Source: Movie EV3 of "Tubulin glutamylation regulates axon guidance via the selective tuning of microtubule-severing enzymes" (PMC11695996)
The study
The authors lower or remove the microtubule-severing enzymes p60-Katanin and Spastin, or tubulin-glutamylating enzymes, in zebrafish embryos, and examine spinal motor axon paths and larval swimming. They also add back mRNAs to test how specific the effects are.

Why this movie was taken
It belongs to the touch-evoked escape test of p60-Katanin knockdown. Larvae 72 hours post-fertilisation are touched with forceps and filmed under a stereomicroscope; no fluorescent marker is shown. There are five panels. Top row, left to right: control morpholino; p60-Katanin morpholino at 1.3 pmol; the same dose plus human KATNA1 mRNA (encodes p60-Katanin). Bottom row, under the middle and right panels: p60-Katanin morpholino at 3.4 pmol; the same dose plus KATNA1 mRNA. The mRNA was given at 120 or 180 pg. Scale bar 2.5 mm. No clock is printed and the frame interval is not stated.

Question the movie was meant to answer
How do larvae respond to touch and swim in each condition, and does morpholino dose or added KATNA1 mRNA make any difference?

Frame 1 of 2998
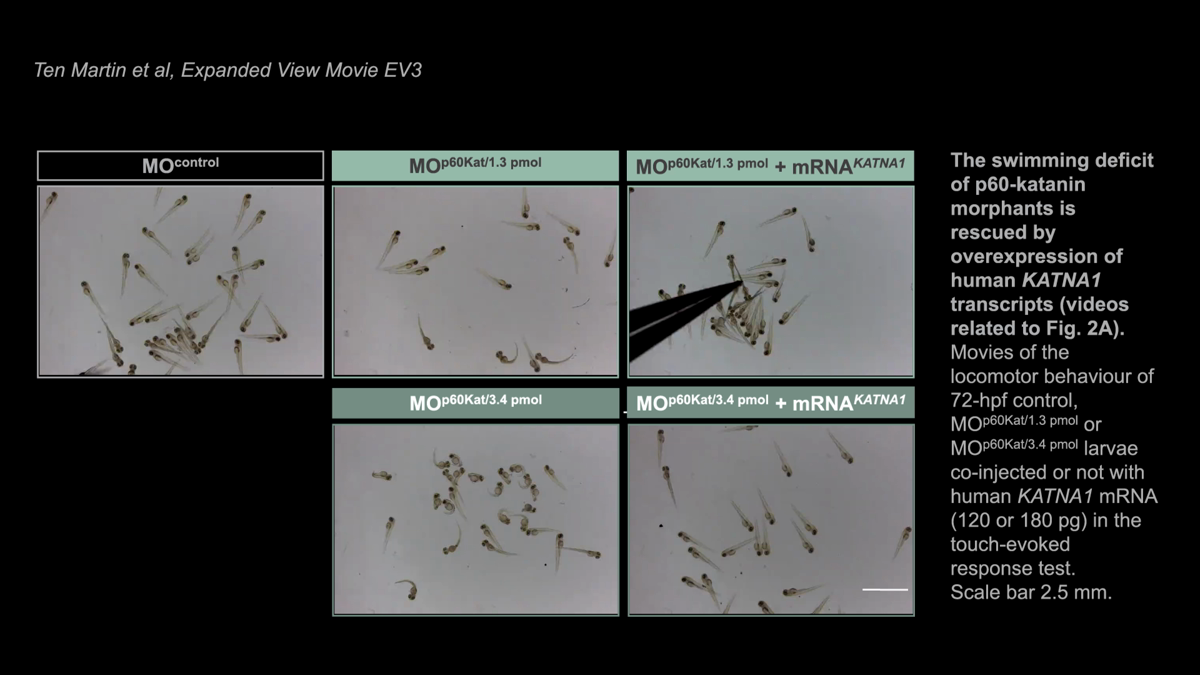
Each 72-hour zebrafish larva carries a complete escape circuit. In wild-type larvae, touch excites Rohon-Beard or trigeminal sensory neurons, which drive hindbrain reticulospinal cells such as the Mauthner neuron. These recruit spinal interneurons and motor neurons, whose axons must have reached the right axial muscle for the trunk to bend fast and then beat in alternation. p60-Katanin cuts microtubules, and so probably helps motor growth cones remodel and steer. The test asks whether larvae with less of it can still turn touch into swimming, and whether human KATNA1 restores that.

No response can be judged from this single frame, although forceps already reach into the clustered larvae given 1.3 pmol plus KATNA1. Body form already differs, however. Control larvae are straight and slender, and most 1.3 pmol larvae are too, with a few curved tails. Many 3.4 pmol larvae are short, curled or bent around a prominent yolk, beside some straighter siblings, whereas those given the same dose plus KATNA1 look mostly straight. This suggests a dose-dependent defect that KATNA1 relieves, but it also complicates the swimming test: a curled trunk could swim poorly for mechanical reasons, even with correctly wired motor axons.

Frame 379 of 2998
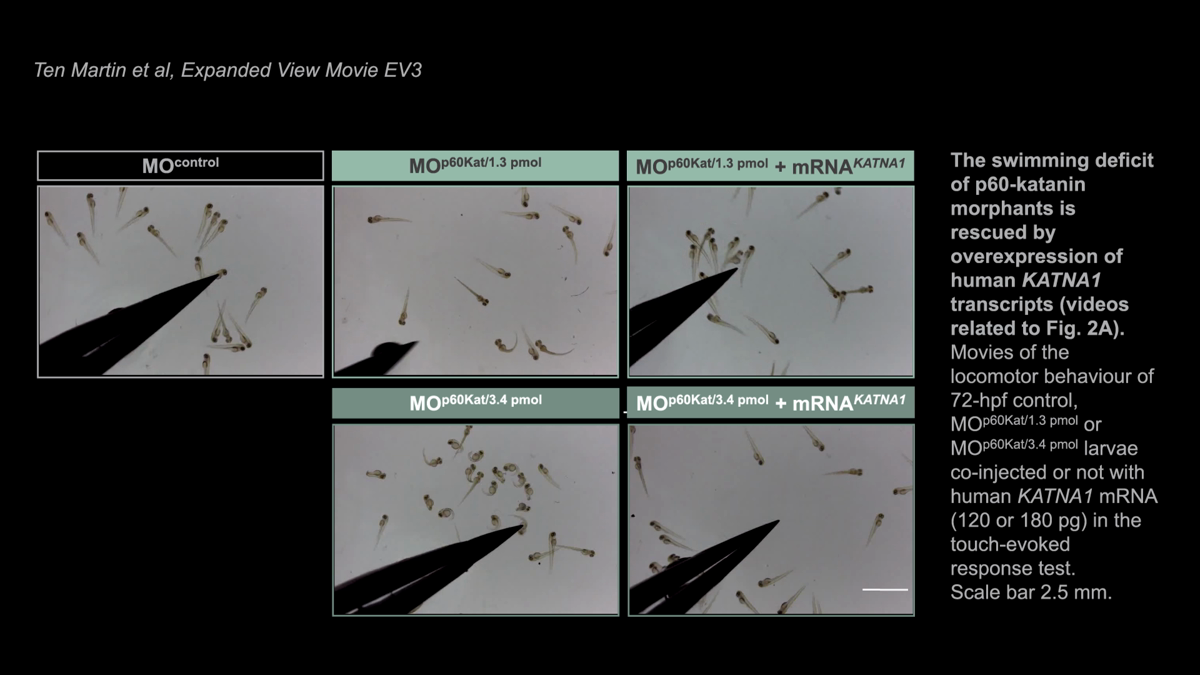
The touch-to-swim pathway works in control larvae: once forceps press into their crowded group, it breaks up within about five frames in wavy smears, as expected of alternating trunk bends. Many settle one to three body lengths off while more distant neighbours stay, so active escape explains this better than stirred water. A later touch sends several larvae off together, so neighbours can be triggered too.

Larvae given 3.4 pmol split by body form. Two straighter ones streak out of the probed knot within five frames; one stops just beyond the group and the other leaves the field. A touched pair then swims about a body length, and one of them, probed again, is gone within about ten frames. The curled majority shift only slightly. Sensing and motor drive therefore survive in some animals, while miswired axons, poor thrust from a curled trunk, or both hold back the rest. At 1.3 pmol, touched straight larvae swim one to three body lengths, while curved, apparently untouched siblings stay put.

With KATNA1, the 1.3 pmol cluster spreads and thins, and centrally placed 3.4 pmol larvae leave the forceps one after another, some as wavy streaks. This supports restored propulsion and fits p60-Katanin loss as the cause, but does not show that motor axons were the tissue repaired.

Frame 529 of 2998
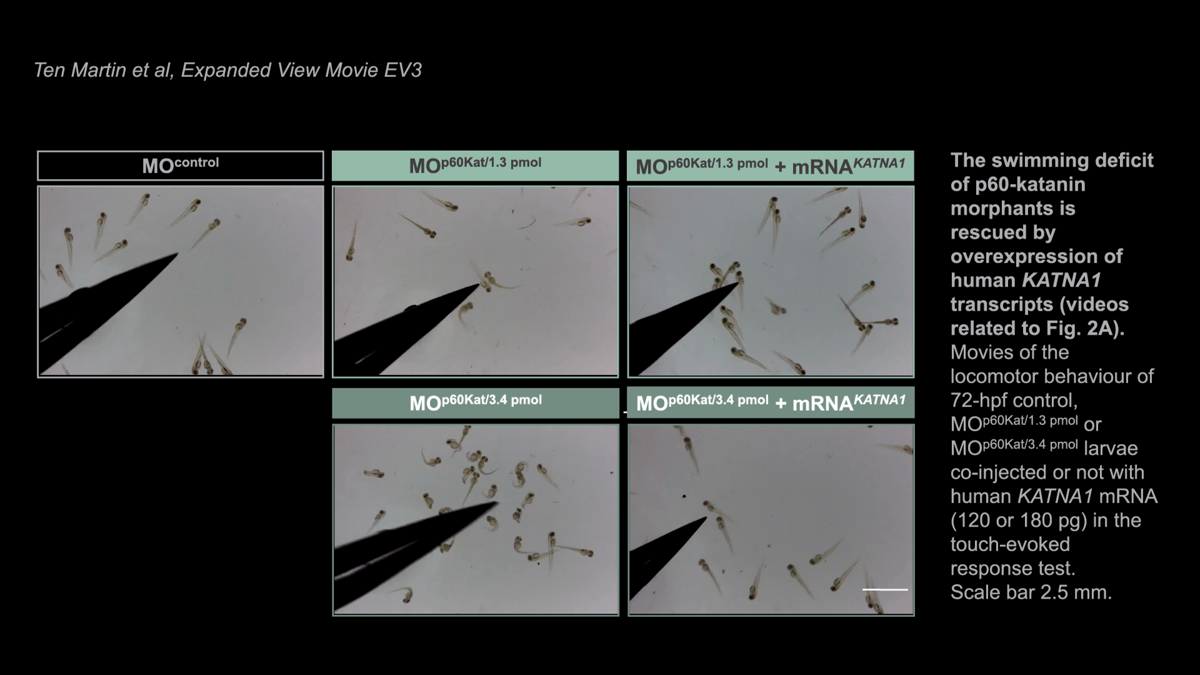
Touch sensing and muscle contraction both work in at least some morphants; what fails is turning contraction into distance. At 1.3 pmol, a curved larva is touched, then beats for about 45 frames while circling within a body length, pauses, and moves again as the forceps return. At 3.4 pmol, two curled larvae blur in place over about 40 frames without leaving the cluster. Controls are gone from the forceps within about ten frames, so these bouts are long, not brief. This weakens failed sensing as a general explanation. A bent trunk probably turns each beat into rotation, although uneven innervation of the two sides could do the same.

With 1.3 pmol plus KATNA1, fleeing larvae leave elongated, wavy streaks, suggesting alternating trunk bends with forward thrust, and the probed cluster thins. One short, bent sibling there blurs but covers little ground, so body form is not restored in every animal.

I should qualify my earlier note: in several panels whole groups now shift together, probably because the dish was moved, so changed position alone is weak evidence of swimming, including for the 3.4 pmol rescue.

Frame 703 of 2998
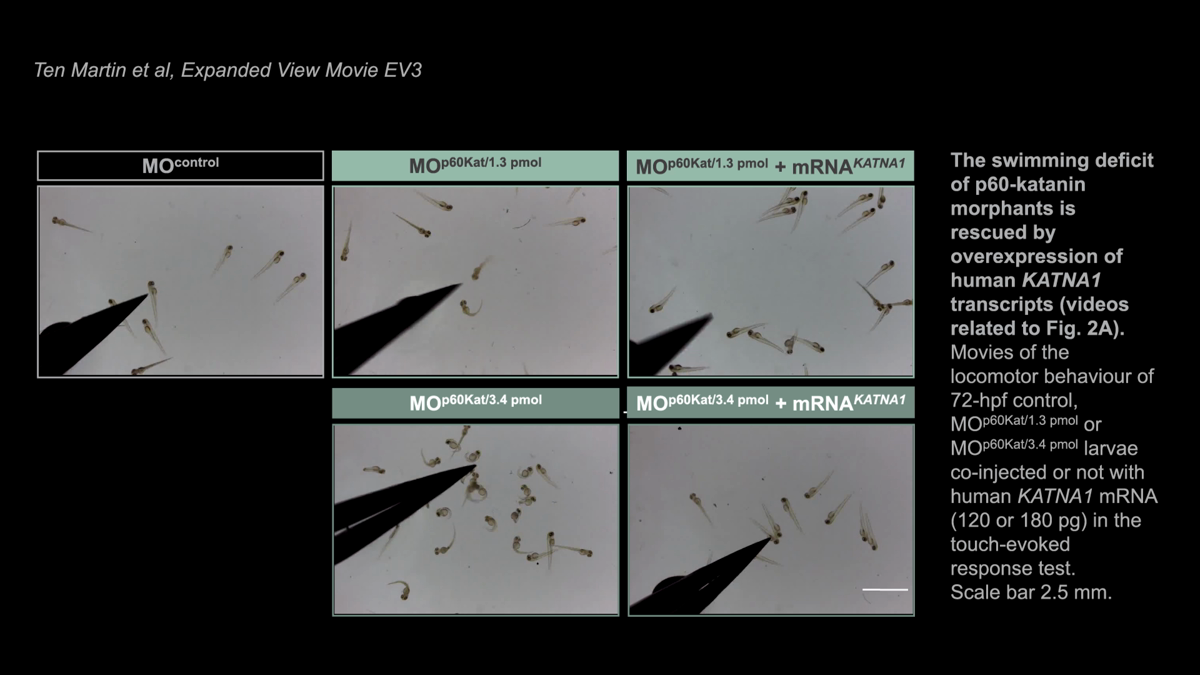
Escape mostly follows the larva being touched, and KATNA1 restores it even at the higher morpholino dose. In the 3.4 pmol rescue, the probed pair leaves the forceps together and comes to rest within about ten frames, two to three body lengths away beside an untouched sibling, while the untouched larvae keep their spacing. My caution about dish movement therefore applies to the group's relocation, but not to that pair's swim. The same holds for 1.3 pmol plus KATNA1: the larvae around the forceps disperse, some joining siblings nearby, while an untouched group across the field stays put. Touched control larvae also go, leaving their neighbours behind.

Without the mRNA, the curved 1.3 pmol larva changes heading repeatedly yet stays within about a body length, supporting the idea that its contractions turn the body rather than drive it forward. At least one straighter companion leaves, so this dose impairs larvae unequally. Probed 3.4 pmol larvae are only jostled or turn locally. Their curled trunks still prevent separating wiring faults from poor mechanics.

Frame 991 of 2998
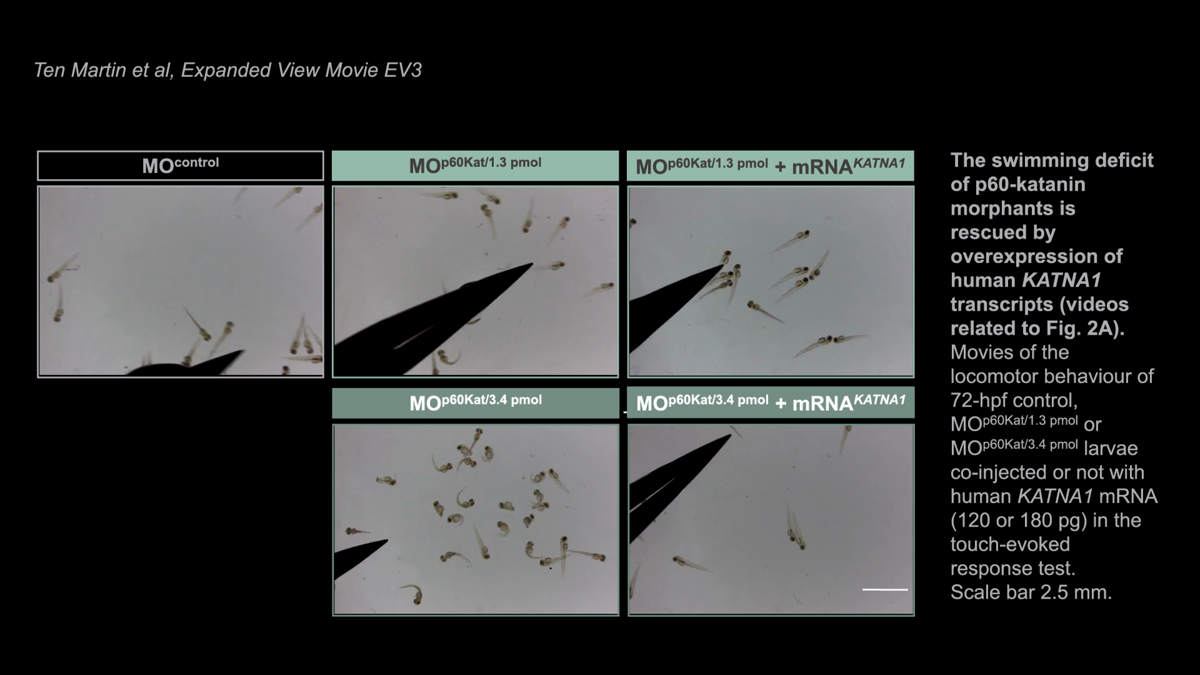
Severe p60-Katanin knockdown spares some straight larvae but not most curled ones. At 3.4 pmol, a straight larva probed inside the cluster streaks away and comes to rest one to two body lengths off within about ten frames, clear evidence of thrust. Most curled larvae keep their places and postures once the forceps move to the group's edge. There, a curled larva handled at the tail ends up facing another way on almost the same spot. A straight trunk is not enough, however: another fairly straight sibling is touched, turns roughly a quarter circle, and stays within about a body length. Weak or poorly coordinated motor output may contribute there, although one larva, possibly pushed by the forceps, is thin evidence.

With KATNA1 at the same dose, the group thins to a few larvae, while a remaining pair and a distant neighbour keep their spacing late on. Individual departures therefore explain the loss better than dish movement. The probed 1.3 pmol rescue group also clears before a new group is brought into view. Without mRNA at 1.3 pmol, straighter larvae change places, whereas the strongly curved one travels little, so impairment remains uneven.

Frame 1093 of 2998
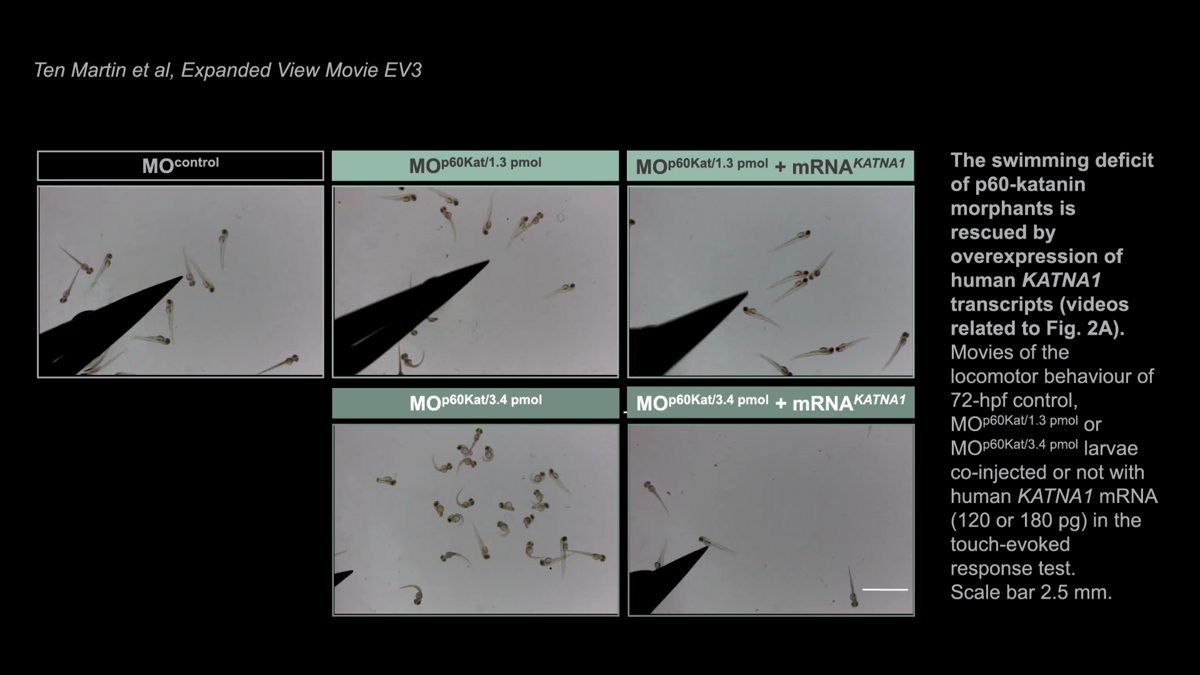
KATNA1 lets touched larvae turn a response into distance at both doses. After 3.4 pmol, both members of the touched pair contract at once and leave within five frames; one stops about one and a half body lengths away and the other is out of view. A larva now at the forceps has not yet gone. With 1.3 pmol plus KATNA1, the touched knot breaks up while siblings beyond it hold place.

Without the mRNA, responses carry larvae less evenly. At 1.3 pmol, a fairly straight larva reacts to touch but stops beside a sibling only about a body length away, allowing for dish drift. Short travel without a curled trunk could mean that swimming ends early, perhaps because motor output is poor, though one animal cannot show a trend. The 3.4 pmol cluster keeps its positions and postures, but the straighter sibling at its edge, which had only turned before, leaves the field on renewed probing, unless the forceps carried it. Its earlier failure was therefore not fixed.

Among controls, the probed group shrinks to two, and one larva blurs into a wavy streak, consistent with fast alternating tail beats.

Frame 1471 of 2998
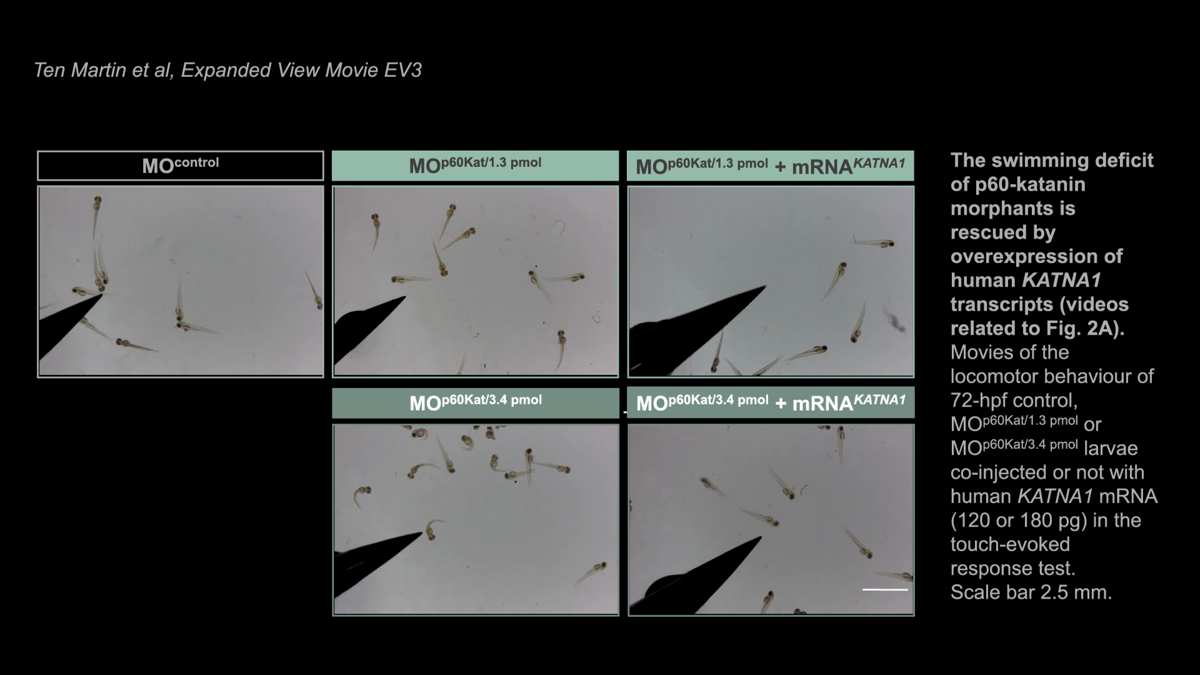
P60-Katanin knockdown can leave the swimming rhythm running without carrying the larva away. At 3.4 pmol, a curled larva touched at the cluster's edge beats for about 95 frames, its heading different in almost every view, yet ends less than a body length away, still bent. A second curled larva, touched later, does the same for about 60 frames. Untouched siblings keep their arrangement. Touch is therefore registered, and motor drive lasts far longer than the ten or so frames a control needs to leave. Weak or brief drive explains this poorly; a bent trunk, or uneven drive to its two sides, fits better.

At 1.3 pmol, touched larvae settle only a short way off. One mildly curved larva reaches open water about two body lengths away, then stays there, so body form or motor output may still limit some.

A touched control larva leaves while its neighbours hold position, though others sit at the tip for about 40 frames first. With 1.3 pmol plus KATNA1, larvae also wait and then go, several as wavy streaks, while siblings stay. At 3.4 pmol plus KATNA1, a newly presented group of mostly straight larvae rearranges, with one blurring at the forceps, supporting restored propulsion.

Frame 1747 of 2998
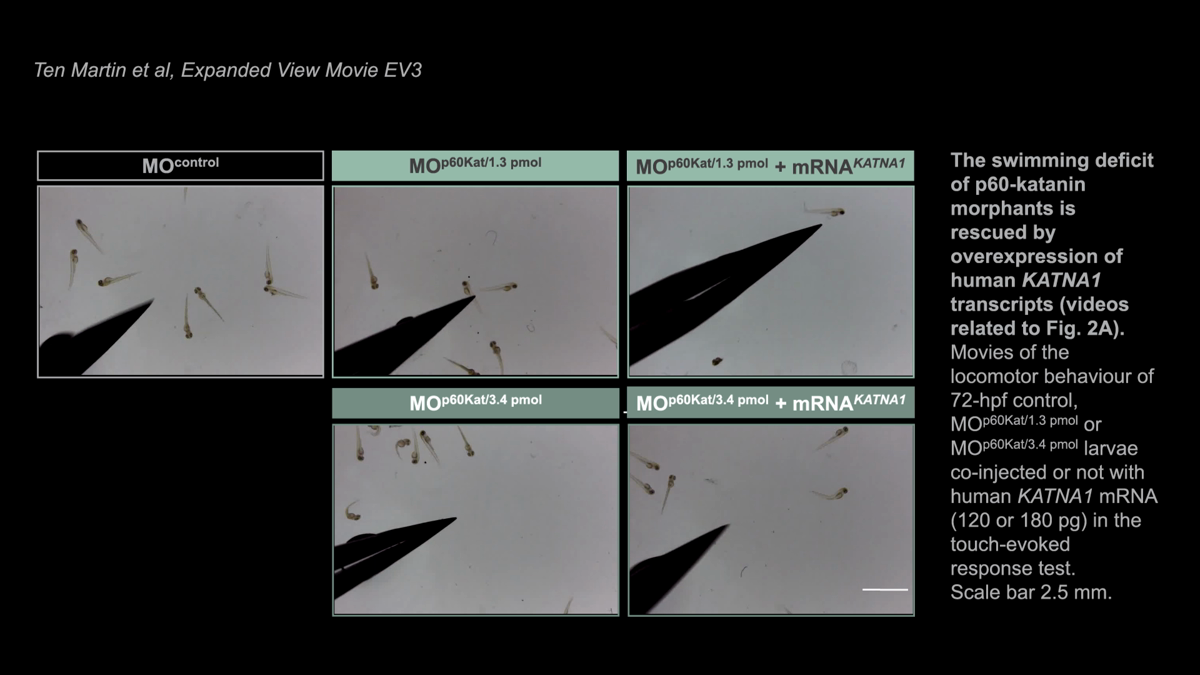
Severe p60-Katanin loss does not always abolish the escape circuit. At 3.4 pmol, a fairly straight larva stays at the forceps through repeated probing, then swims about two body lengths and leaves the field within about 20 frames, while siblings at its edge keep their positions. A wavy streak, probably the same animal, then keeps crossing the far edge for about 100 frames before a larva comes to rest there. Its beat is fast, alternating and sustained, so any deficit lies more in starting or steering than in endurance. Such larvae probably keep enough p60-Katanin or working motor innervation, and a straight trunk gives them thrust. The curled siblings seen again at the end are not tested here.

At 1.3 pmol, the probed group also thins quickly while an untouched pair keeps its spacing, so substantial escape survives at this dose.

With 3.4 pmol plus KATNA1, an early wavy streak suggests alternating trunk beats. Later the touched larva and close neighbours clear away, while three siblings stay, supporting restored propulsion. The 1.3 pmol rescue group thins too, but dish movement contributes and one larva still sits at the forceps. The touched control larva moves off while a distant pair holds place.

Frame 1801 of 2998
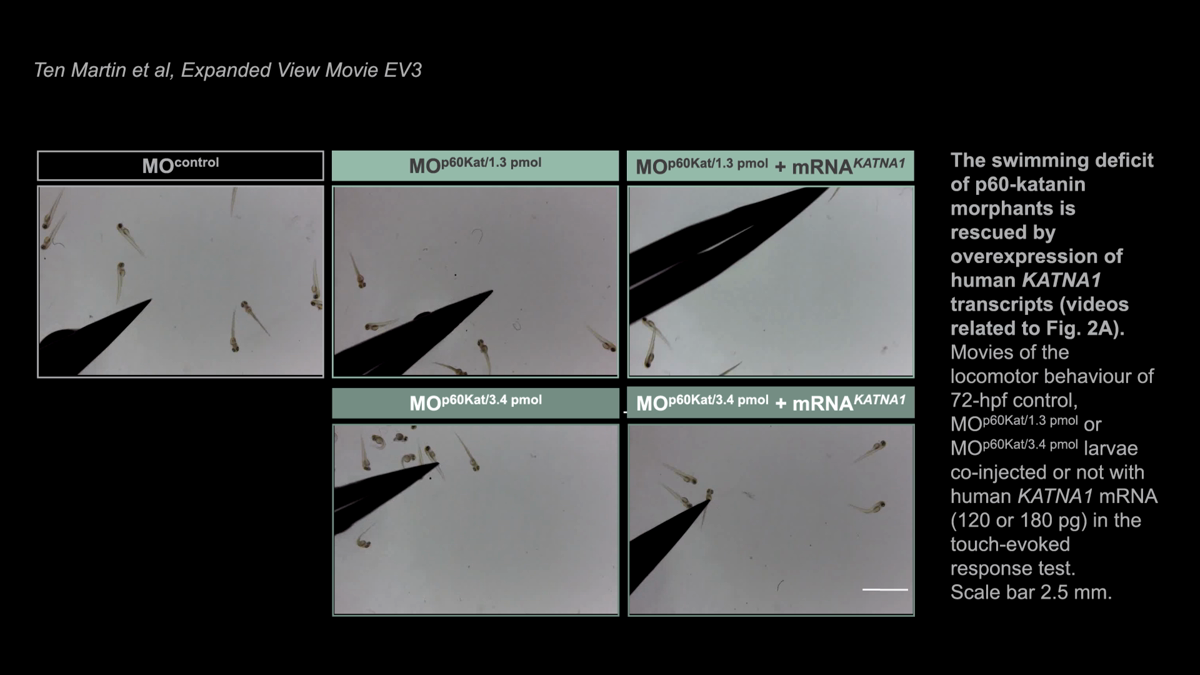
Touch drives complete escapes in controls and in larvae given 1.3 pmol plus KATNA1, and larvae given 1.3 pmol alone also swim well here. The rescue larva stays in place as the forceps reach it, then is gone by the next view while a nearby sibling holds position. Its sudden departure, despite a kinked tail tip, fits intact sensing and strong motor output. The touched control larva also leaves without its neighbours.

At 1.3 pmol, two larvae probed in turn leave the forceps. The first blurs and settles beside the shaft about two body lengths away; the second streaks off and is out of view within about ten frames. Both distances lie within the range that controls cover, so touch sensing, motor drive and thrust all work in these two animals.

At 3.4 pmol, a curled larva blurs and shifts slightly beside the forceps shaft, which may have pushed it; the newly approached cluster keeps its arrangement. With KATNA1 at that dose, the group drifts together and the larva now contacted has not left, so its response remains undecided.

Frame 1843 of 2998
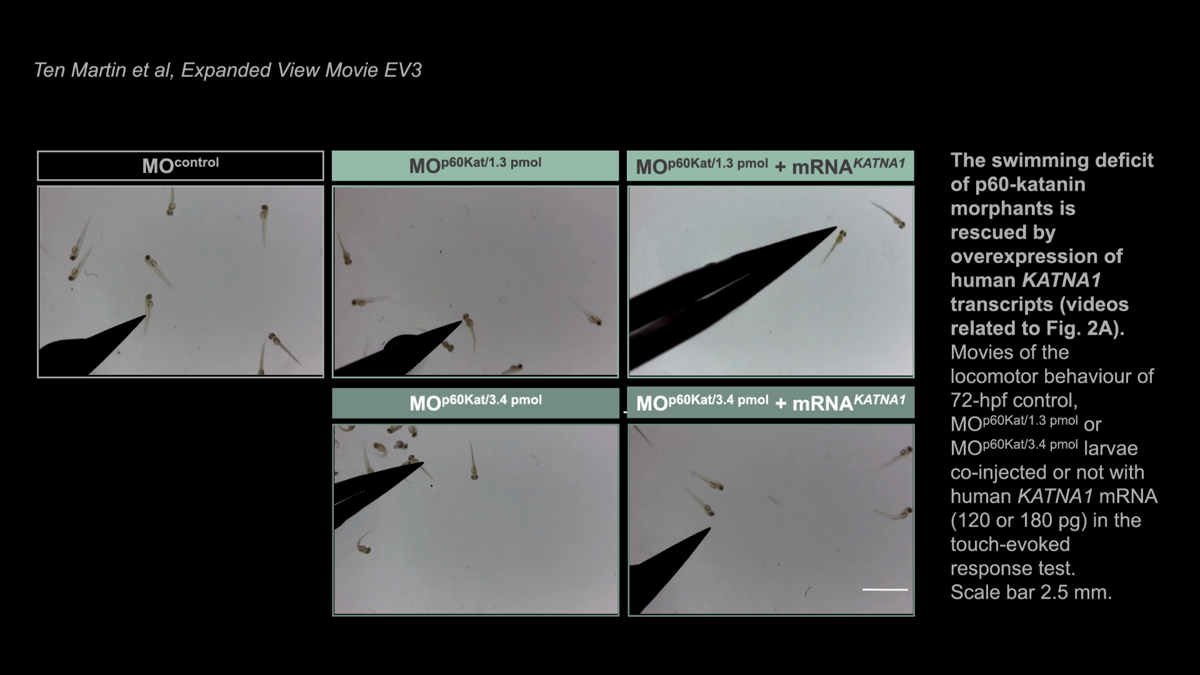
KATNA1 lets a larva given the 3.4 pmol dose turn touch into a fast escape, settling the response I left undecided. The contacted larva leaves the forceps within about seven frames, probably the faint blur then seen by the field edge, while its two companions keep their spacing through a slow dish drift. Such speed and selectivity fit a working sensory-to-motor pathway with good thrust.

Without the mRNA, the probed 3.4 pmol larva seems to turn in place, its tail ending up on the other side of the forceps tip, though the forceps may have pushed it. A straighter neighbour rotates slightly, and the cluster stays. Movement without travel again suggests weak or poorly coordinated motor output, or contact too light to trigger a full escape.

The other panels show no clear escape: larvae given 1.3 pmol, with or without KATNA1, drift with the dish. A control larva also stays beside the forceps tip for nearly thirty frames, so such waiting is not a sign of failed wiring; contact may simply not have reached threshold.

